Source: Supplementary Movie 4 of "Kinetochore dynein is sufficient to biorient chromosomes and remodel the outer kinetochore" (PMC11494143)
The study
The authors use one-cell C. elegans embryos, whose chromosomes have diffuse, line-shaped kinetochores. They remove the three main microtubule-directed activities on chromosomes (Ndc80 module, kinetochore dynein module, chromokinesin KLP-19), then compare this with embryos in which only one is left, following chromosome position and angle relative to the spindle axis.

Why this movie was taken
It shows the "Ndc80 module-only" condition. RNAi against rod-1 (an RZZ complex subunit needed to recruit dynein to kinetochores) and klp-19 leaves the microtubule-binding Ndc80 module in place. The embryo expresses GFP::H2b, marking chromosomes, and GFP::γ-tubulin, marking spindle poles; both appear in the same greyscale channel. Single panel; each frame is a maximum projection of 5 spinning-disk confocal planes 1.5 µm apart. The methods give 3 s between stacks for this type of analysis; playback is 18 times real time. No clock or scale bar is visible in the frames checked.

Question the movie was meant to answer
How are chromosomes positioned and oriented between the spindle poles over time, and do they separate, when only the Ndc80 module is present?

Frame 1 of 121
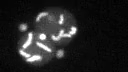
This is a one-cell C. elegans embryo in late prophase, with the egg and sperm pronuclei pressed together and their envelopes probably still largely intact. Unincorporated GFP::H2b fills two abutting rounded compartments, and the condensed chromosomes inside them are rods scattered mostly near the periphery. Each pronucleus should carry six replicated chromosomes, but overlap in the projection prevents a full count, and the compact round spot is probably a chromosome seen end-on. GFP::γ-tubulin marks two centrosomes at opposite ends of the junction between the pronuclei, so the future spindle axis is already set.

Normally, once the envelopes become permeable, microtubules reach the line-shaped kinetochores that run along each sister chromatid. Kinetochore dynein captures microtubules laterally, the chromokinesin KLP-19 pushes chromosomes away from the poles, and the Ndc80 module forms end-coupled attachments. Together they bring chromosomes to the equator with their long axes perpendicular to the spindle, so that sisters face opposite poles.

Here rod-1 and klp-19 RNAi should leave only the Ndc80 module. The chromosomes lie at varied angles, without any plate, as expected before microtubules gain access. The test is whether Ndc80 alone can centre them, turn them and let sisters separate.

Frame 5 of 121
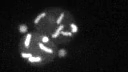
The pronuclei remain separate, and no directed chromosome movement has begun. Over about 12 s each condensed chromosome shifts only slightly and in its own direction. The chromosome nearest one centrosome, in the lower pronucleus, straightens and tilts by roughly 10° away from perpendicular to the future spindle axis. Near the junction, a bent chromosome in the other pronucleus opens into a rod, now easier to tell from its neighbour. Such uncoordinated motion probably reflects thermal motion and jostling of the pronuclei, with some apparent shortening from tilt in the projection or continued condensation, rather than Ndc80-based pulling.

The unincorporated GFP::H2b haze, measured above the cytoplasm, falls by about 30% in the upper pronucleus but only about 15% in the lower one. Both still stand out as filled compartments. Bleaching should dim the two alike, so the upper envelope has probably begun to leak first, although a focus change could contribute. The two centrosomes keep nearly the same spacing, so the axis is stable. This is still close to baseline: chromosomes at mixed angles, before any clear sign of kinetochore-microtubule engagement.

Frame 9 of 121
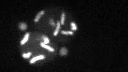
The chromosomes are still turning within the two pronuclei, with no coordinated movement toward a pole or the equator. In the lower pronucleus, the round chromosome gains a short tail, supporting the earlier end-on reading: it is tipping into view. Beside the nearer centrosome, a chromosome steadily swings its inner end outward, coming to lie almost across the future spindle axis. Another, close to the junction, stays almost parallel to that axis, so there is no shared orientation yet. In the upper pronucleus, two rods briefly line up end to end and then slip past each other, while a faint chromosome comes into focus near the centre.

The steady swing could be an early microtubule contact, but drift along the envelope or pushing on it would look the same. GFP::H2b haze still fills both compartments, most clearly the lower one, so free histone has not fully dispersed. The centrosomes are only slightly farther apart, and Ndc80-driven pulling is not yet evident.

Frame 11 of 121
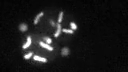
The lower-pronucleus chromosomes are moving faster while their envelope becomes permeable, lagging behind the upper one. Over about 6 s the GFP::H2b haze in the lower pronucleus drops by nearly a fifth, as expected if free histone leaks into the cytoplasm, yet it remains clearly above the upper pronucleus, whose haze has already lost more than half its starting level.

The outermost chromosome, far from the pronuclear junction, swings by roughly 40°, mostly in the last 3 s, from steeply oblique to nearly parallel with the future spindle axis. That is the wrong direction for biorientation. The chromosome beside the nearer centrosome moves inward, away from that pole, and bows, its middle displaced farthest into the pronucleus. The pole itself barely moves.

With KLP-19 depleted, this probably reflects astral microtubules pressing on the envelope or chromosome, or the pronucleus slackening as it permeabilises; a first microtubule contact could also cause the swing. Upper-pronucleus rods only jostle, two lining up end to end again. No chromosome shows sustained poleward, Ndc80-type movement yet.

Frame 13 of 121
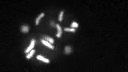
The lower-pronucleus chromosomes are being pressed inward and turned, still without poleward pulling. The one beside the nearer centrosome moves a little farther from that pole over about 6 s and straightens from its bow, lying almost perpendicular to the spindle axis. Its short neighbour pivots by roughly 20°, mostly in the last 3 s, so the two now lie side by side. The outermost chromosome and the rod near the junction remain roughly parallel to the axis, so these turns look local rather than coordinated biorientation.

The former end-on chromosome tips further into view and lies along the junction rod. In the upper pronucleus, a bent chromosome also turns and its end-to-end contact opens.

Both centrosomes shift slightly with the chromosomes and the axis tilts by only a few degrees, so some of the motion belongs to the whole assembly. Microtubules growing against the weakening envelope or the chromosomes probably drive the inward movement; stable Ndc80 end-on attachment to the nearer pole would more likely pull the chromosome toward it.

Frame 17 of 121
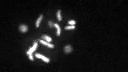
Individual chromosomes are still being turned without being brought into a common orientation. The clearest case is the short lower-pronucleus chromosome that had just come to lie beside its longer neighbour. It flattens slightly, then over about 9 s pivots by roughly 80°, swinging its outer end around while its inner end overlaps the neighbour. It had been nearly perpendicular to the spindle axis and is now oblique, so biorientation is lost rather than gained.

The GFP::H2b haze in the lower pronucleus has now fallen almost to the level of the upper one, so both envelopes are probably permeable and microtubules can reach both chromosome groups. The one-sided swing suits force on one arm, perhaps from microtubules reaching past a weakening envelope, or a single lateral contact; the overlapping neighbour may act as a pivot. The neighbour itself keeps its near-perpendicular angle and lies slightly farther from the closest pole, which argues against stable Ndc80-based poleward pulling.

In the upper pronucleus, the compact spot lengthens into a short rod, as an end-on chromosome tipping into view would. The outermost and junction rods stay near-parallel to the axis. The poles separate only slightly, so no spindle-wide response is evident.

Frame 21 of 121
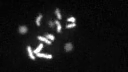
The lower-pronucleus chromosomes are starting to move farther through space, but each still goes its own way. The near-perpendicular chromosome slides steadily inward over about 12 s, from roughly a third of the way between the poles to a little under halfway, while largely keeping its angle. It moves away from the nearer pole without KLP-19, so microtubule pushing, envelope collapse or a pull through Ndc80 from the opposite pole could each explain it.

Its departure exposes the neighbour as a full-length rod, oblique to the axis. The earlier "short" chromosome was therefore partly hidden or tilted, and its 80° pivot about one end is less certain. The outermost rod turns about 20°, mostly late, yet stays near-parallel to the axis. Along the junction, two side-by-side rods slip slightly in opposite directions, which argues against simple drift of the whole assembly.

Upper-pronucleus chromosomes mostly jostle, and pole spacing hardly changes. One chromosome approaching the middle is not yet congression, and there is no shared biorientation.

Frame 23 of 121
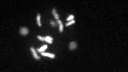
The forming spindle is now moving as a unit, and most of the apparent chromosome travel comes from this. Over about 6 s the pole nearer the upper-pronucleus pair moves outward. Pole spacing rises steadily by about 4% and the axis tilts a further 4°. Cortical dynein pulling on astral microtubules is a likely driver, since rod-1 RNAi removes only the kinetochore pool.

Three lower-pronucleus chromosomes travel with the assembly and keep their fractional positions between the poles. The one that had been sliding inward is stalled at a little over 40% of the way across, so its congression has not continued. It also turns from about 60° to 45° relative to the axis, away from biorientation, while the outermost rod ends almost exactly parallel.

Upper-pronucleus chromosomes also turn: the rod nearest the other pole straightens and loses a near-perpendicular angle, and the side-by-side pair pivots together. The junction rods overlap more and lag behind the departing pole. Chromosomes are reorienting, but any Ndc80 attachments are not yet biorienting or centring them.

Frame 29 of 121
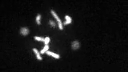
Chromosomes are now engaging individually, and some of their motion exceeds what the shifting spindle can explain. Over about 18 s the pole nearer the upper-pronucleus pair moves outward again, adding another 4% or so to pole spacing. The outermost lower rod travels farther than that pole and closes on it, while a junction rod, also near-parallel to the axis, slides out toward the opposite pole, mostly in the later part of the interval. These are the first good candidates for Ndc80 end-coupled pulling, although lateral sliding is possible.

Orientation is improving for a few chromosomes. The other junction chromosome swings to nearly perpendicular, and the lower-pronucleus chromosome stalled near the middle returns from about 45° to 60°, so its earlier loss of angle was not lasting. The two nearly touch end to end, but the brief closing and reopening argues against a stable link.

The upper pair shifts inward from its pole as one member rotates. Movements toward and away from the poles thus coexist, without a shared plate or sister separation.

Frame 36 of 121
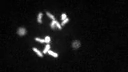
Several chromosomes are turning toward biorientation and shifting inward, but the set has not aligned. Over about 21 s pole spacing grows by roughly 5%, mostly late. The near-middle lower chromosome reaches the midpoint and steepens from about 60° to 70° relative to the axis. Its junction neighbour, first swinging oblique, becomes a compact spot. If it is end-on, it has tipped into depth and probably remains perpendicular to the spindle. In the upper-pronucleus pair, one member also looks end-on while the other turns to about 60°, and both move inward.

Such turning could mean that Ndc80 attachments are beginning to engage opposite poles, but the inward shift alone does not show it. In the study's embryo lacking all three activities, chromosomes gather toward the middle by about as much at this stage, so the forming spindle, or the collapsing envelopes, can probably do this unaided.

The two candidates for poleward pulling did not continue: the junction rod is now farther from its pole and the outermost lower rod holds its distance, so the earlier slides may have been transient or lateral contacts. Both remain within about 20° of the axis. The upper rods separating from end to end look like different chromosomes, not sisters.

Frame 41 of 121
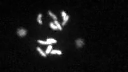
Individual chromosomes keep gaining and losing orientation, so any Ndc80 attachments are not yet holding them all bioriented. Over about 15 s the spot near the junction tips into view as a rod, mostly in the first 3 s, and ends almost parallel to the spindle axis. Its perpendicular, end-on orientation was therefore transient, and my earlier hint of biorientation there was premature. A partly defocused upper chromosome also appears to turn away from a near-perpendicular angle.

The near-middle lower chromosome is the exception: it stays at the midpoint and about 70–75° to the axis while pole spacing grows roughly 4–5%, as balanced pulls from both poles would predict. One member of the upper pair also steepens, while its end-on partner tips to an oblique angle. The outer upper chromosome stays near-perpendicular but about a quarter of the way across, bowed toward the nearer pole, perhaps through one-sided attachment. Without KLP-19 and kinetochore dynein, orientation and centring remain uncoupled; no plate or sister separation is visible.

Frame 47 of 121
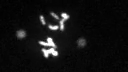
The lower-pronucleus chromosomes are converging on the spindle middle, but without a lasting shared orientation. Over about 18 s pole spacing grows another 4%, yet the oblique rod and the outermost rod approach each other from opposite sides of the equator, so this is real inward movement. The oblique rod steepens by about 25°, mostly in the first 9 s. The outermost rod shortens into a compact shape late on, probably tipping into depth and so possibly leaving its long-held near-parallel angle. Ndc80 attachments gaining opposing pulls would explain both, though crowding could contribute.

The near-middle lower chromosome, which I read as balanced, stays central but tilts well away from perpendicular, so any biorientation was not stable. The junction spot briefly turns end-on again, then tips out obliquely.

In the upper group, one rod turns near-perpendicular while lying off-centre; its bowed neighbour sits near the midpoint but rotates almost parallel to the axis. Centring and orientation remain uncoupled, with no single plate or sister separation.

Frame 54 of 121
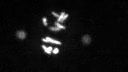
The chromosomes are still turning independently, and the clearest turns now go away from biorientation. Over about 21 s one upper rod rotates steadily by some 50-60°, from near-perpendicular to strongly oblique, overlapping its bowed neighbour. Meanwhile the tilted junction chromosome swings down beside the other junction rod, leaving both within about 20° of the spindle axis. Any Ndc80 attachments here have not locked the chromosomes across the spindle; one-sided or lateral contacts could be aligning them with microtubules.

The outermost lower chromosome behaves differently: it becomes a discrete round spot near the midpoint and stays so for several frames. If end-on, it is perpendicular to the axis, the best current candidate for balanced pulls.

The upper end-on chromosome tips out beside its partner. Six upper chromosomes can now be distinguished, so these are probably two chromosomes rather than separating sisters. The spindle lengthens another 6-7%, almost entirely by movement of one pole, and the two pronuclear groups remain separate.

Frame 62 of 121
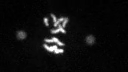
The chromosomes are still trading orientations rather than locking into one, and the best candidate for balanced pulls has now failed. The outermost lower chromosome, round for the first few seconds, slides against its neighbour and by the end of these 24 s has tipped out as a short rod almost parallel to the spindle axis. Any perpendicular, end-on orientation was therefore temporary, so opposed Ndc80 pulls, if present, did not hold.

In the upper group some turns go the other way. A faint oblique rod steepens to about 60–65°, mostly between 15 and 21 s, and the overlapping pair opens into a V as one member steepens. One junction rod also steepens while its partner stays near-parallel, so gains remain individual. The upper chromosome near one pole keeps its near-perpendicular angle, about a third of the way across.

The spindle lengthens another 5–6%, again mainly by one pole moving, while chromosomes stay near the middle. The gap between the pronuclear groups narrows, perhaps as the spindle compacts, yet there is no plate or sister separation.

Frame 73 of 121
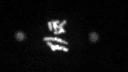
The upper-pronucleus chromosomes now gather into a compact cluster, the clearest collective alignment so far, while the lower ones stay mostly lengthwise along the spindle. Over about 33 s the upper chromosome nearest one pole moves from about 35% to 40% of the way across and joins a neighbour as two closely spaced, near-perpendicular rods; another upper rod stays oblique. The cluster also draws closer to the spindle axis. Ndc80 attachments acquiring opposing pulls would explain this centring and turning, with compaction of the microtubule array probably helping.

The two junction chromosomes slide apart end to end, briefly opening a gap, then overlap again, remaining near-parallel to the axis. One-sided or lateral attachments to opposite poles could do this. Their lengthwise angle needs no such attachment, however: in the study's embryo lacking all three activities, chromosomes in both groups come to lie along the spindle. The brief gap is not sister separation. Below them, a chromosome stands end-on as a round spot for several seconds, then merges with its neighbours, so that orientation again fails to last visibly. Pole spacing grows about 7%, without a single plate.

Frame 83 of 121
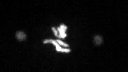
The upper-pronucleus chromosomes continue to gather into a plate-like block, while the lower ones keep their lengthwise arrangement. Over these 30 s the oblique upper rod swings from about 45–50° to near-perpendicular, mostly in the first 20 s, and packs against its neighbours near the spindle midpoint. Ndc80 attachments gaining opposing pulls would explain this joint turning and centring; once packed, the chromosomes may also constrain each other. Alignment is still incomplete: the outlying rod on one side moves slightly closer to the middle but tilts from about 75° to near 60°, so centring and orientation again diverge.

In the lower group, one junction chromosome keeps its outer tip less than a third of the way across while its neighbours shift the other way. Its inner end comes to overlap the oblique rod, forming a bent chain, probably two chromosomes crossing rather than one stretched. One-sided or lateral attachment could hold it there. The pronuclear groups nearly touch as pole spacing grows about 5%, but no sister separation is visible.

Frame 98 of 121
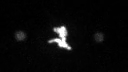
The spindle stops lengthening just as the two pronuclear groups join into one branched mass near its middle, the best sign yet that Ndc80-only chromosomes are bearing load between the poles. Over about 45 s pole spacing grows by less than 2%, after rising steadily for minutes. In the study's embryos lacking all three activities, or keeping only kinetochore dynein, the poles keep separating over the same frames. In other work, kinetochore-microtubule attachments oppose cortical pulling, and depleting ROD-1 delays these load-bearing attachments without abolishing them (PMC5818066).

Congression goes further but is incomplete. The inner junction rod turns from within about 30° of the spindle axis to about 60°, mostly in the first 20 s, and its end meets the upper block. Opposing pulls through Ndc80 would explain this turn toward biorientation, although crowding against the block could lever it too.

The chromosome trailing toward one pole is drawn inward, its tip moving from about 30% to 36% of the way across, yet its outer arm stays nearly lengthwise. The opposite tip barely shifts. The outlying upper rod shortens into a stub as it merges, probably by tipping or overlap, so its angle is no longer readable. No sister separation is visible.

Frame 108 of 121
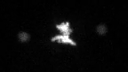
The spindle has stopped lengthening, and the chromosomes are probably entering anaphase with alignment incomplete. Over about 30 s pole spacing stays constant within about 2%, while the spindle axis swings by about 9° and then partly returns. Cortical dynein pulling unequally on astral microtubules probably drives this rocking. The lower chromosomes rotate with the axis and their two outer tips keep their places, about 35% and 65% of the way across, so they move as part of the spindle, and Ndc80 attachments are a likely link.

The chromatin changes mainly in the last 9 s. The upper block frays and widens toward one pole, from about 16% to 20% of pole spacing, while the still-lengthwise trailing arm thickens and shows gaps beneath it. Cohesin loss, letting sisters part under opposing Ndc80 pulls, would explain this; the gaps could also be neighbouring chromosomes sliding apart or a focus change. No two sister sets are yet distinct, so separation is only suggested.

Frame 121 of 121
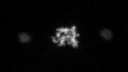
The chromosomes are now in anaphase: chromatin parts toward both poles, but slowly and without resolving into two clean sets. Over about 39 s the compact mass opens into short, thinner pieces. From about 6 s in, its density along the spindle splits into two humps, which move apart from about 5% to 15% of pole spacing while the valley between them deepens by more than half. This makes sister separation, only suggested before, much more likely. In the study's control embryo, two clean plates stand about 27% of pole spacing apart within roughly 27 s of first parting.

The side facing one pole gathers into a nearly continuous, roughly perpendicular band, while the other stays ragged, with strands still bridging them. The formerly lengthwise lower tips stay about one third and two thirds of the way across; one curls and the other thickens.

Ndc80 attachments probably supply the pulling force. One line-shaped kinetochore could be attached to both poles, holding some sisters between them; in other work such attachments bend and stretch kinetochores (PMC6303103), and ROD-1 depletion alone leaves lagging anaphase chromatin in some embryos (PMC5818066). Entanglement or overlap in the projection could also look like bridges.

The axis rocks by up to about 15°, consistent with cortical pulling, and the spindle resumes lengthening, by about 4% and mostly late. Ndc80 alone thus left chromosomes near the middle, but orientation and, by the movie's end, separation incomplete.

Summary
Chromosomes in this one-cell embryo should reach spindle microtubules only through the Ndc80 module, without kinetochore dynein or KLP-19. At 0 s, condensed rods lie at mixed angles in two abutting pronuclei. Free GFP::H2b haze fades first from the upper pronucleus, halved by about 24 s, and the lower one catches up by about 48 s, consistent with envelopes permeabilising at different times. From then to about 185 s, individual chromosomes turn and move both toward and away from the poles. Several gain near-perpendicular angles and lose them, as repeated, unstable attachment would produce. Pole spacing rises by about 64% by 216 s, probably through cortical dynein, yet chromosomes gather toward the middle. One pronuclear group packs into a partly perpendicular block (216–246 s), while the other stays largely lengthwise. Pole separation nearly stops from about 246 s as the groups touch and then merge (by 291 s), probably because chromosomes now link the poles. From about 312 s chromatin frays; by 360 s it has parted into two humps 15% of pole spacing apart, probably sisters, with strands still between them.

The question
The movie answers partly. Ndc80-only chromosomes approach the spindle middle slowly and as two groups: compare frames 36, 73 and 98. Up to about frame 36 they gather no more than chromosomes in the study's embryo lacking all three activities; later they pack closer (spread along the axis about 6% of pole spacing at frame 90, against 10% there and about 3% in the control plate). They do not acquire a common perpendicular orientation. Angles are gained and lost in frames 36–62; in frames 73–98 one group is mostly turned across the spindle while members of the other lie along it. The control plate is almost wholly crosswise, and the embryo lacking all three activities mostly lengthwise, so this one lies between. Separation begins in frames 108–121, but is slower than in the control and not clean by the last frame. The lasting halt in pole separation, absent when all three activities are gone or only kinetochore dynein remains, is the best evidence that Ndc80 attachments bear load. Each condition is one embryo, kinetochores and microtubules are unmarked, projection hides tilt, and the movie cannot show whether separation finishes later.

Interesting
First, the two pronuclear groups behave differently: one forms a crosswise block while the other stays lengthwise. Lengthwise is also where chromosomes settle without any of the three activities, so the lower group may simply have failed to gain opposed attachments. Parental origin or starting position could bias this. The difference is clear, its cause unknown. Label one parent's chromosomes and score many embryos.

Second, the groups touch only at about 255–270 s, well after the haze disappears; the control groups meet about 75 s after theirs fades, and without all three activities they stay apart. Envelope membranes persist between the parental chromosomes, and their scission depends on chromosome alignment (PMC8956289), so late alignment could delay the meeting. I am sure of the gap, but the barrier here is a guess. Image a nuclear-envelope marker and tubulin.

Third, the lengthwise chromosomes keep tips near one-third and two-thirds of the pole spacing while the axis rocks, and strands persist there in anaphase. One line-shaped kinetochore may be attached to both poles, as seen after BUB-1 loss (PMC6303103). Confidence is low to moderate, because overlapping chromosomes could look alike. Image kinetochores with microtubules in three dimensions, or sever one side by laser and watch for recoil.

Fourth, chromatin parts about 290 s after the haze half-fades, against roughly 190 s in the control. RZZ also helps recruit Mad1 and Mad2 (PMC5818066), so a checkpoint delay would be unexpected. With one embryo each, confidence is low; time anaphase in many embryos with and without MAD-2.

